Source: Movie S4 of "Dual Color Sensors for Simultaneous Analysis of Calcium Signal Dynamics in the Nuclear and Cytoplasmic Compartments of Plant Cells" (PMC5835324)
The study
The authors build pairs of single-colour calcium sensors (GECOs), one sent to the nucleus and one to the cytoplasm, and use them to follow calcium in both compartments of the same living root cell in Medicago truncatula and Arabidopsis.

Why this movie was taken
It uses the colour-swapped sensor NGCR-GECO1, made to check for intrinsic differences between the two sensors. Transgenic M. truncatula root hairs were treated with 10^-9 M Nod factors, signals from symbiotic rhizobia. Green is nuclear G-GECO1 and red is cytoplasmic R-GECO1; each gets brighter when calcium rises. Overlap of green and red looks yellow. It is a single merged confocal view over bright field (grey). The printed clock, apparently min:sec:ms, runs from 00:00:000 to 10:23:750; distinct frames are about 1.25 s apart. When Nod factors were added relative to clock zero is not stated. Scale bar 20 µm.

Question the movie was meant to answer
Does calcium change in the nucleus and cytoplasm of a Nod factor-treated root hair, and how do the two signals relate in time and place?

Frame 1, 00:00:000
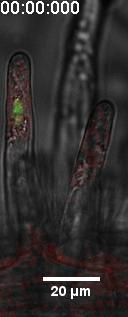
These are young root hairs, tubular outgrowths of single epidermal cells of a Medicago root and the cells that rhizobia normally enter. From other work, the LysM receptor NFP, a pseudokinase at the plasma membrane that probably needs a partner kinase [PMC3672211], is required for Nod factors to start calcium spiking, whereas LYK3, though important for infection, is not [PMC3908372]. A message then reaches the nucleus, where channels of the nuclear envelope (DMI1, CNGC15) and the MCA8 pump release and recapture stored calcium in repeated spikes, which the nuclear kinase CCaMK decodes to switch on symbiotic genes. The experiment asks whether each nuclear release also reaches the cytoplasm, and in what order, using G-GECO1 in the nucleus and R-GECO1 in the cytoplasm.

In the left hair, the nucleus sits well behind the tip within granular cytoplasm and already gives a clear G-GECO1 signal. R-GECO1 runs through this hair's cytoplasm to the tip and is stronger there than in the right hair, so calcium may be raised in both compartments; a visible resting signal is the alternative, and one frame cannot decide. The right hair shows only weak, patchy R-GECO1 and no distinct bright nucleus, consistent with low calcium. The larger hair behind gives no clear sensor signal, probably from weak expression or its focal position, so its calcium cannot be read.

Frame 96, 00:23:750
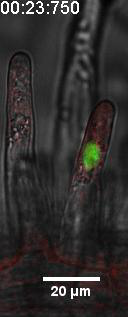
The right hair has just fired a calcium spike in both compartments. Its nucleus was indistinguishable from the surrounding cytoplasm up to 00:21:250, shows part of its area at 00:22:500 and is filled by G-GECO1 at 00:23:750. A rise within about 2.5 seconds suggests channels in the nuclear envelope opening together and discharging stored calcium down a steep gradient, probably helped by calcium promoting further release.

R-GECO1 from this nucleus to the tip has roughly doubled by 00:23:750. At the extreme tip it starts brightening by 00:20:000, about 2.5 seconds before the nucleus shows any signal. An early rise at the apex before a nuclear spike has been reported in Medicago with another sensor, where streaming of sensor-rich cytoplasm could not be excluded [PMC6539980]. R-GECO1 also has the higher calcium affinity and may report a small rise sooner, so the apical lead is real in the signal but uncertain as calcium.

The left hair was finishing a spike: its nuclear G-GECO1 peaks near 00:01:250 and is lost by 00:07:500, so the first frame's signal was not a resting level. Its R-GECO1 falls by about half over the same seconds, so its cytoplasm shared the rise. Pumps such as MCA8 have probably returned the calcium to the store. The two hairs spike out of step, which suggests that each cell runs its own oscillator.

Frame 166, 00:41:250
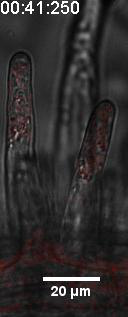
The right hair has ended its spike and returned to the quiet phase. G-GECO1 falls steadily from 00:25:000, is weaker and patchy at 00:26:250 and is gone by 00:30:000, so the nucleus was visibly lit for about 7.5 seconds, with a fast rise and a slower decline. Release channels have probably closed while pumps such as MCA8 refill the store; a low calcium tail could still lie below what the display shows. The dim patch toward the rear of the fading nucleus may be the nucleolus, where the sensor could be sparse.

Cytoplasmic R-GECO1 peaks at about 00:25:000, then falls to its earlier patchy level by about 00:31:250, a second or two behind the nucleus. The cytoplasmic rise therefore belonged to this spike. Its longer tail could mean slower clearance, but R-GECO1 binds calcium more tightly in vitro than G-GECO1, so it would also stay lit longer at the same calcium.

The left nucleus stays dark throughout, so its pause has lasted over 30 seconds. Neither hair has yet shown a second full spike, so no period can be measured.

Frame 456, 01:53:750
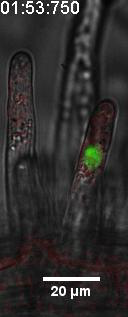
Both hairs are now oscillating. The right hair fires again at 01:03:750 and 01:53:750, so its onsets are 41 and 50 seconds apart, and the last rise takes under 1.25 seconds. The left hair has fired too, at 00:55:000 and 01:32:500, with smaller nuclear signals that last about 5 seconds. Its weak signal may mean smaller releases, or a focal plane that only grazes its nucleus. No release is seen between these, so the quiet phases are real; each probably lets pumps refill the nuclear envelope store and channels recover before the next discharge.

R-GECO1 brightens and becomes more even toward the right hair's tip during both nuclear spikes, and is patchier between them. The left hair's cytoplasm also brightens with its 00:55:000 spike, but not clearly with the weaker one at 01:32:500. The cytoplasmic rise is probably calcium released on the cytoplasmic side of the envelope or spreading from the nucleus. Each rise stays within the firing cell, and neither neighbour's spike triggers the other, so the oscillators look independent. The dimmer patch at the rear of the right nucleus recurs, supporting the nucleolus reading.

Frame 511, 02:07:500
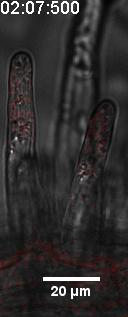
The right hair is ending its third visible spike, recapturing calcium over about four seconds after a rise of under 1.25 seconds. G-GECO1 still fills the nucleus, weaker and patchier, at 01:56:250, is a faint remnant at 01:58:750 and is undetectable from 02:00:000. The earlier spikes declined over a similar few seconds, so this cell seems to end each release in a repeatable way, probably by closing its channels while pumps reload the envelope store. The contrast between abrupt release and graded removal fits channels emptying a store down a gradient and pumps working against one.

Cytoplasmic R-GECO1 falls more gradually: it is still raised at 01:58:750, when the nucleus is nearly dark, and returns to its quiet level by about 02:00:000 to 02:02:500. Cytoplasmic calcium may therefore linger for a second or so. However, G-GECO1 binds calcium less tightly than R-GECO1 in vitro, so it could go dark first even if both compartments recovered together. The slight return of R-GECO1 at 02:07:500 is within its usual flicker.

The left nucleus remains dark throughout, so its neighbour's spike has not visibly triggered it.

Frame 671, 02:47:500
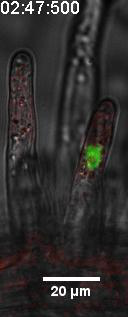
The two hairs discharge in turn, still out of step. The left hair fires from 02:17:500, peaks at 02:20:000 and is dark again by 02:25:000, a visible spike of about 7.5 seconds, 45 seconds after its previous onset. Its signal is stronger than in its last two spikes, which may mean a larger release or a nucleus lying better in focus.

The right hair stays quiet through its neighbour's spike, then discharges again at 02:47:500, with a rise of under 1.25 seconds. That is about 54 seconds after its third onset, following gaps of about 41 and 50 seconds. The slight lengthening could mean slower store refilling, but three gaps are too few to tell it from ordinary variation. Unmatched timing again favours a separate oscillator in each cell.

R-GECO1 again roughly doubles toward the right hair's tip as the nucleus fires, in the same frame within the 1.25-second resolution, so neither compartment clearly leads here. The left hair shows at most a slight cytoplasmic rise with its spike, close to flicker.

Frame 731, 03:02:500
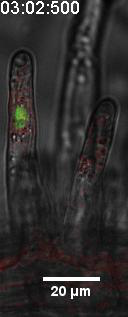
The left hair has started a new nuclear spike while the right hair recovers. G-GECO1 fills the left nucleus at 03:02:500 although it was dark at 03:01:250, so this rise took under 1.25 seconds, supporting abrupt, self-reinforcing opening of envelope channels. It comes 45 seconds after this cell's last onset, the same as its previous gap and similar to its neighbour's spacing.

The right nucleus repeats its graded recovery: still full but weaker at 02:50:000, a faint remnant at 02:52:500, undetectable from 02:53:750. Its R-GECO1 falls toward the tip over the same seconds, again consistent with the end of a cytoplasmic rise. A dark round body remains where the nuclear signal had been dimmer, and the left nucleus also has a dim rear patch; both are probably nucleoli.

R-GECO1 around and ahead of the left nucleus has barely changed at 03:02:500, although the nuclear signal is already strong. Any cytoplasmic rise in this spike therefore lags the nuclear one by a frame or is still too small to see.

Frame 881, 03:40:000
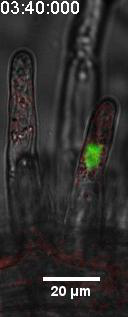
The right hair has fired its fifth visible nuclear spike while its neighbour sits in its quiet phase. G-GECO1 first appears in the right nucleus at 03:38:750 and fills it at 03:40:000, 51 seconds after its last onset. That is close to the preceding gap of about 54 seconds, so it does not support progressive slowing. The nucleus was dark throughout the pause, so this is one true cycle.

The left hair has completed its release: its nuclear signal peaks at 03:03:750, is a weak remnant at 03:08:750 and is gone by 03:11:250, a decline similar to its neighbour's. It has not fired again. Its R-GECO1, unchanged when the nucleus first lit, nearly doubles by 03:03:750, stays raised to 03:07:500 and drops at 03:08:750. This cell's cytoplasm therefore shares the spike, rising about a second after the nucleus.

R-GECO1 again roughly doubles toward the right hair's tip with its spike. It drifts slightly upward over the few seconds before, but this is near flicker, so it gives no firm sign that the cytoplasm leads.

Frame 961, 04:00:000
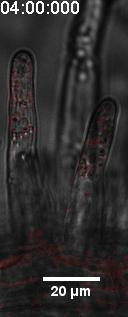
The right hair has closed its fifth visible spike and re-entered the quiet phase. G-GECO1 dims across the whole nucleus by 03:43:750 and is undetectable from 03:46:250, so the nucleus was visibly lit for about 7.5 seconds. The nucleus-wide dimming fits calcium being removed all around the envelope, probably by pumps such as MCA8, rather than draining from one side. R-GECO1 is still raised toward the tip at 03:43:750 and is back at its quiet level by 03:45:000, so in this spike the two compartments recover together, within the frame spacing.

The left nucleus stays dark through its neighbour's recovery. It has shown no spike for about 57 seconds since its last onset, longer than its previous gaps of 37 to 45 seconds, so its rhythm is less regular than those gaps suggested.

The several dark round bodies in the right hair change position between moments, so the one I took for the nucleolus could be a vacuole or organelle.

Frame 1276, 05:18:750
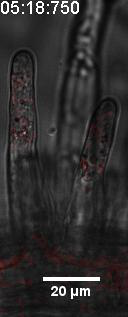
Both hairs keep cycling, each firing twice in this stretch and never together. The left hair discharges at 04:03:750 and 05:06:250, each lighting its nucleus for about 8 seconds; its gaps have lengthened to 61 and 62 seconds from about 45. The right hair fires its sixth visible spike at 04:23:750 and its seventh at 04:56:250. That last gap, 32 seconds, is its shortest yet, and the seventh spike is somewhat weaker and briefer, about 5 seconds. A discharge from an incompletely refilled store would look like this, though that is a guess.

One cell speeding up while the other slows argues again for separate oscillators. R-GECO1 brightens toward the tip of whichever hair is firing, strongly in the left hair at 04:03:750 and the right at 04:23:750, more weakly with the right hair's short seventh spike, and it falls back each time. No cytoplasmic rise clearly precedes a nuclear one.

A dark round body holds its place at the rear of the right nucleus from 04:40:000 onward, matching the dim patch in the spike. This revives the nucleolus reading I had doubted.

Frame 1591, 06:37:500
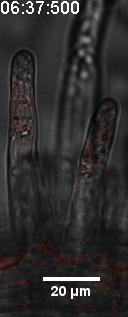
Both hairs still respond to Nod factors, and their spikes nearly coincide for once. The right hair fires its eighth visible spike at 05:55:000, 59 seconds after the last, and its nucleus is dark by 06:02:500. The left hair fires at 06:01:250, 55 seconds after its own last onset, just as its neighbour finishes, and is dark by 06:10:000. Two rhythms with different periods would sometimes drift together like this, so the near overlap need not mean that one cell triggered the other. The quiet phases to 06:37:500 are no longer than either cell's normal spacing, so nothing suggests that signalling is failing.

R-GECO1 roughly doubles toward the tip of each hair during its own spike and is patchy on either side. In the right hair it rises with the nucleus. In the left hair it is unchanged when the nucleus first lights at 06:01:250 and rises over the next few seconds, as in its spike at 03:02:500. That fits calcium spreading outward from the nuclear region in this cell, but the delay is only one or two frames.

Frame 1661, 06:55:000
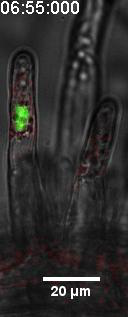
The left hair discharges calcium throughout its nucleus again, 54 seconds after its last onset, in step with its recent cycles. G-GECO1 fills the nucleus strongly at 06:55:000 after being essentially absent at 06:53:750, a rise of under 1.25 seconds, as expected if envelope channels open together. The signal is the strongest this nucleus has shown. The focal plane shifted around 06:46:250, bringing round bodies in this hair into view, so better focus on the nucleus is a likelier reason than a larger release.

R-GECO1 between this nucleus and the tip is moderately higher than in the quiet phase, by less than in some earlier spikes, so the cytoplasm is probably beginning to share the rise. The cytoplasmic sensor has dimmed across all the tissue, including the root below, probably by bleaching, so a similar relative rise now looks fainter.

The dark bodies flank the lit nucleus, so they are probably small vacuoles or other organelles, not nucleoli.

The right nucleus stays dark 60 seconds after its last onset, about as long as its longest earlier gap.

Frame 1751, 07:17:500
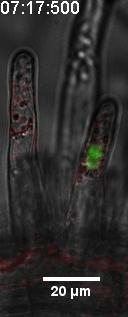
The two hairs have swapped phases: the left cell has recaptured its nuclear calcium and the right cell has discharged. In the left hair, G-GECO1 still fills the nucleus at 06:58:750, weaker, and is gone by 07:02:500, so the nucleus was visibly lit for about 7.5 seconds. Its R-GECO1 toward the tip peaks at 06:57:500 at more than twice its quiet level and is back down by 07:01:250, so the cytoplasm rose and fell with this spike. A paler round body stays where the middle of the nucleus was dimmer, between the darker bodies, and is probably its nucleolus.

The right hair's release is under 1.25 seconds old: its nucleus was dark at 07:16:250. It comes 82 seconds after its last onset with no spike between, so this is one long cycle, the longest so far, perhaps from slower store refilling. R-GECO1 is still patchy toward this hair's tip although the nuclear signal is already clear. In this spike, then, the nuclear rise shows first, even though R-GECO1 is the more sensitive sensor; a weak cytoplasmic signal in this focal plane could exaggerate the delay.

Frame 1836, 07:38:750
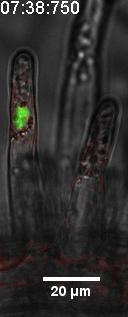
The left hair keeps its rhythm, discharging calcium throughout its nucleus from 07:36:250, 41 seconds after its last onset and well within this cell's range. G-GECO1 starts weakly at 07:36:250 and fills the nucleus brightly at 07:38:750, after being absent at 07:35:000. R-GECO1 there is slightly higher but only a little beyond flicker, so any cytoplasmic rise is smaller than in its previous spike.

The right hair has ended its release: its nucleus is brightest at 07:18:750, still full at 07:21:250 and dark by 07:25:000, about 7.5 seconds of visible signal. R-GECO1 toward this tip, at its quiet level when the nucleus first lit at 07:17:500, has doubled by 07:18:750, peaks at about 07:20:000 and is nearly back by 07:22:500, while the nucleus is still lit. Here the cytoplasm follows the nucleus by about a second and does not outlast it. That fits calcium spreading from, or released just outside, the nuclear envelope and being cleared quickly in the cytoplasm.

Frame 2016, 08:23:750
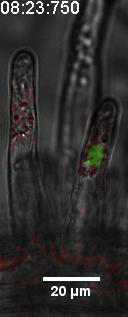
The right hair has started another nuclear release, while the left hair has completed one and is resting. In the right hair, G-GECO1 appears in the nucleus at 08:23:750 after being absent at 08:22:500 and throughout since 07:25:000. The gap of 66 seconds follows one of 82 and exceeds this cell's early gaps of 41 to 54. No spike falls between, so these are two long cycles in a row, perhaps from slower store refilling or weakening stimulation. R-GECO1 lies around the nucleus but has not risen toward the tip. The release has been caught within its first 1.25 seconds, and again the nuclear signal shows first.

The left nucleus is dark by 07:45:000, so its spike was visible for about 7.5 seconds. Its flanking bodies hold their places, so the quiet is probably genuine rather than lost focus. At 47 seconds after its last onset, its next discharge is only now due.

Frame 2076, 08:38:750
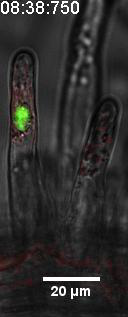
The two hairs have again fired out of step: the right cell has recaptured its nuclear calcium, and the left cell has just released its own. In the right hair, G-GECO1 more than doubles from 08:23:750 to its maximum at 08:25:000, dims across the whole nucleus by 08:28:750, is a faint remnant at 08:31:250 and is gone by 08:33:750. Release therefore took about 2.5 seconds, and removal, probably by pumps such as MCA8, more than twice as long. R-GECO1 toward this tip is more than doubled at 08:25:000, one frame after the nucleus lit, and has fallen back by about 08:31:250, so a small cytoplasmic rise again accompanies and slightly follows the nuclear one.

The left nucleus, dark at 08:36:250, lights at 08:37:500 and is strongly lit at 08:38:750, 61 seconds after its last onset. Its gaps have ranged from about 37 to 62 seconds, so this is a long but ordinary cycle. Its R-GECO1 ahead of the nucleus is about doubled as it fires, a clear cytoplasmic rise. The dark flanking bodies are less distinct beside the lit nucleus, but a focus change would not raise the cytoplasmic signal all the way toward the tip.

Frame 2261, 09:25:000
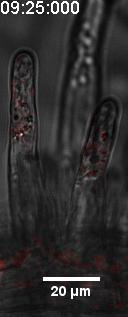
The left cell has completed two nuclear discharges in this stretch, and both hairs are now quiet. Its first, begun at 08:37:500, is gone by 08:46:250; R-GECO1 ahead of its nucleus falls back by about 08:42:500, before the nucleus is dark. It then fires again at 09:11:250, peaks at 09:12:500 and is dark by 09:18:750. That gap of 34 seconds is its shortest, straight after one of its longest, so this oscillator varies from cycle to cycle without drifting steadily. The earlier the store or channels recover, the sooner the next release can start, but nothing here shows why recovery was quick.

The cytoplasmic rise with the 09:11:250 spike is slight, only a little beyond flicker, so a strong nuclear release need not be matched by an equally visible cytoplasmic one. The dark flanking bodies are visible between the spikes, so focus is steady.

The right nucleus has shown no new spike for 61 seconds. After gaps of 82 and 66 seconds, this suggests that its cycle is now longer or less regular, perhaps from slower store refilling.

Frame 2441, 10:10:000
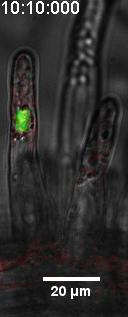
Both cells are still cycling late in the recording, each on its own schedule. The right hair fires at 09:42:500 with a full-strength nuclear signal, its nucleus dark at 09:41:250; by 09:47:500 only the fading end remains, and it is dark soon after. The gap of 79 seconds, following 82 and 66, supports a longer cycle in this cell, perhaps from slower store refilling. R-GECO1 toward its tip is higher at 09:42:500 and more than doubled at 09:43:750, then falls, so a cytoplasmic rise still accompanies the spike although the sensor is now dim.

The left nucleus stays dark during that spike and discharges from 10:07:500, filling strongly by 10:10:000. This is 56 seconds after its last onset, close to its average of about 50, so the left oscillator has not slowed as its neighbour's has. R-GECO1 ahead of the nucleus turns from patchy to more even as it fires, reaching about twice its quiet level at 10:10:000, one or two frames after the nucleus first lit. The nucleus again shows its rise first here, but the cytoplasmic signal is too faint for a firm order.

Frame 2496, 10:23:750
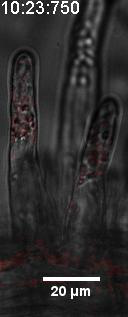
The left cell has recaptured its nuclear calcium, so the recording ends with both hairs in their quiet phase. G-GECO1 still fills the left nucleus, weaker, at 10:12:500, shrinks to a faint remnant at 10:15:000 and is gone by 10:17:500. This repeats the graded decline seen before, probably as channels close and pumps such as MCA8 refill the store. The remnant lies about 1 µm tipward of the nuclear centre, which suggests that the rear cleared slightly sooner, though a thinner rear or the nucleolus in this focal plane could look the same.

R-GECO1 ahead of this nucleus falls with the nuclear signal and is back at its quiet, patchy level by about 10:15:000. The right nucleus stays dark 41 seconds after its last onset, too early to call a failure.

Overall, each hair shows its own repeated nuclear spikes, nearly all accompanied by a brief cytoplasmic rise in the same cell. The two compartments rise within about a second of each other, closer than this frame rate can order with confidence.

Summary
Nod factors, sensed at the root hair surface, are known to make nuclear envelope channels release stored calcium repeatedly, while pumps such as MCA8 recapture it; nuclear CCaMK decodes the spikes into symbiotic gene expression. Here, G-GECO1 reports repeated nuclear calcium spikes in two hairs, rising within about 2.5 seconds, declining over 4 to 6 seconds and visible for 5 to 9 seconds in all.

The right hair spikes eleven times, with onsets at 00:22:500, 01:03:750, 01:53:750, 02:47:500, 03:38:750, 04:23:750, 04:56:250, 05:55, 07:17:500, 08:23:750 and 09:42:500. The left hair begins mid-spike, then fires at 00:55, 01:32:500, 02:17:500, 03:02:500, 04:03:750, 05:06:250, 06:01:250, 06:55, 07:36:250, 08:37:500, 09:11:250 and 10:07:500. Gaps range from 32 to 82 seconds in the right hair and 34 to 62 in the left. Cytoplasmic R-GECO1 rises briefly in the firing hair, and not in its neighbour. Both nuclei are quiet at 10:23:750.

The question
Yes, calcium changes in both compartments. Every right-hair spike comes with a cytoplasmic R-GECO1 rise toward the tip, typically to about twice its quiet level, as at 00:23:750, 01:53:750 and 04:26:250. Most left-hair spikes do too, as at 03:03:750, 04:06:250 and 08:38:750; the rise is slight or uncertain in its weakest or late spikes (01:32:500, 07:36:250, 09:11:250). R-GECO1 dims through the movie, probably by bleaching, so later rises look fainter.

The compartments rise together to within about a second on average, which 1.25-second frames cannot order firmly. In some spikes the nucleus shows first (03:02:500, 07:17:500, 08:23:750). In the right hair's first spike the extreme tip brightens about 2.5 seconds before the nucleus. The cytoplasm often fades about a second after the right nucleus, but in the paper's sensor-swapped movie the nuclear signal outlasts the cytoplasmic one instead, so this lag probably follows the tighter-binding R-GECO1 rather than the compartment. Faster traces would be needed for order, and an untreated control to attribute the spikes to Nod factors.

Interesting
1. The two hairs spike out of step, as at 03:02:500, when the left fires while the right recovers, and left spikes fall at scattered points of the right hair's cycle. Each cell probably runs its own oscillator. I am fairly confident there is no tight coupling, but two cells cannot exclude weak coupling. Test by cross-correlating spike times across many neighbouring hairs.

2. The right hair's gaps lengthen from 41 to 54 seconds in its first cycles to 59 to 82 in its last four, while the left hair's show no trend. Store refilling may slow, or signalling may adapt, in that cell; light stress on both hairs is a less likely cause. Confidence is moderate for the trend, low for its reason. Test with longer recordings, renewed Nod factor and a calcium sensor in the store.

3. The early brightening at the right hair's tip, from 00:20, resembles apical precursors described with another sensor in Medicago, where streaming could not be excluded [PMC6539980]. It is only hinted at in later spikes. Confidence is low. Test with a ratiometric sensor and a calcium-insensitive marker at the tip.

4. Both hair tips advance by about 0.5 µm at most in ten minutes, although the cells keep spiking. Tip growth may be paused or these hairs may be maturing, so spiking need not accompany fast growth. Confidence is low, because focus drift could mask or mimic growth. Test by tracking tips before and after treatment, including in spiking-defective *dmi1* mutants.

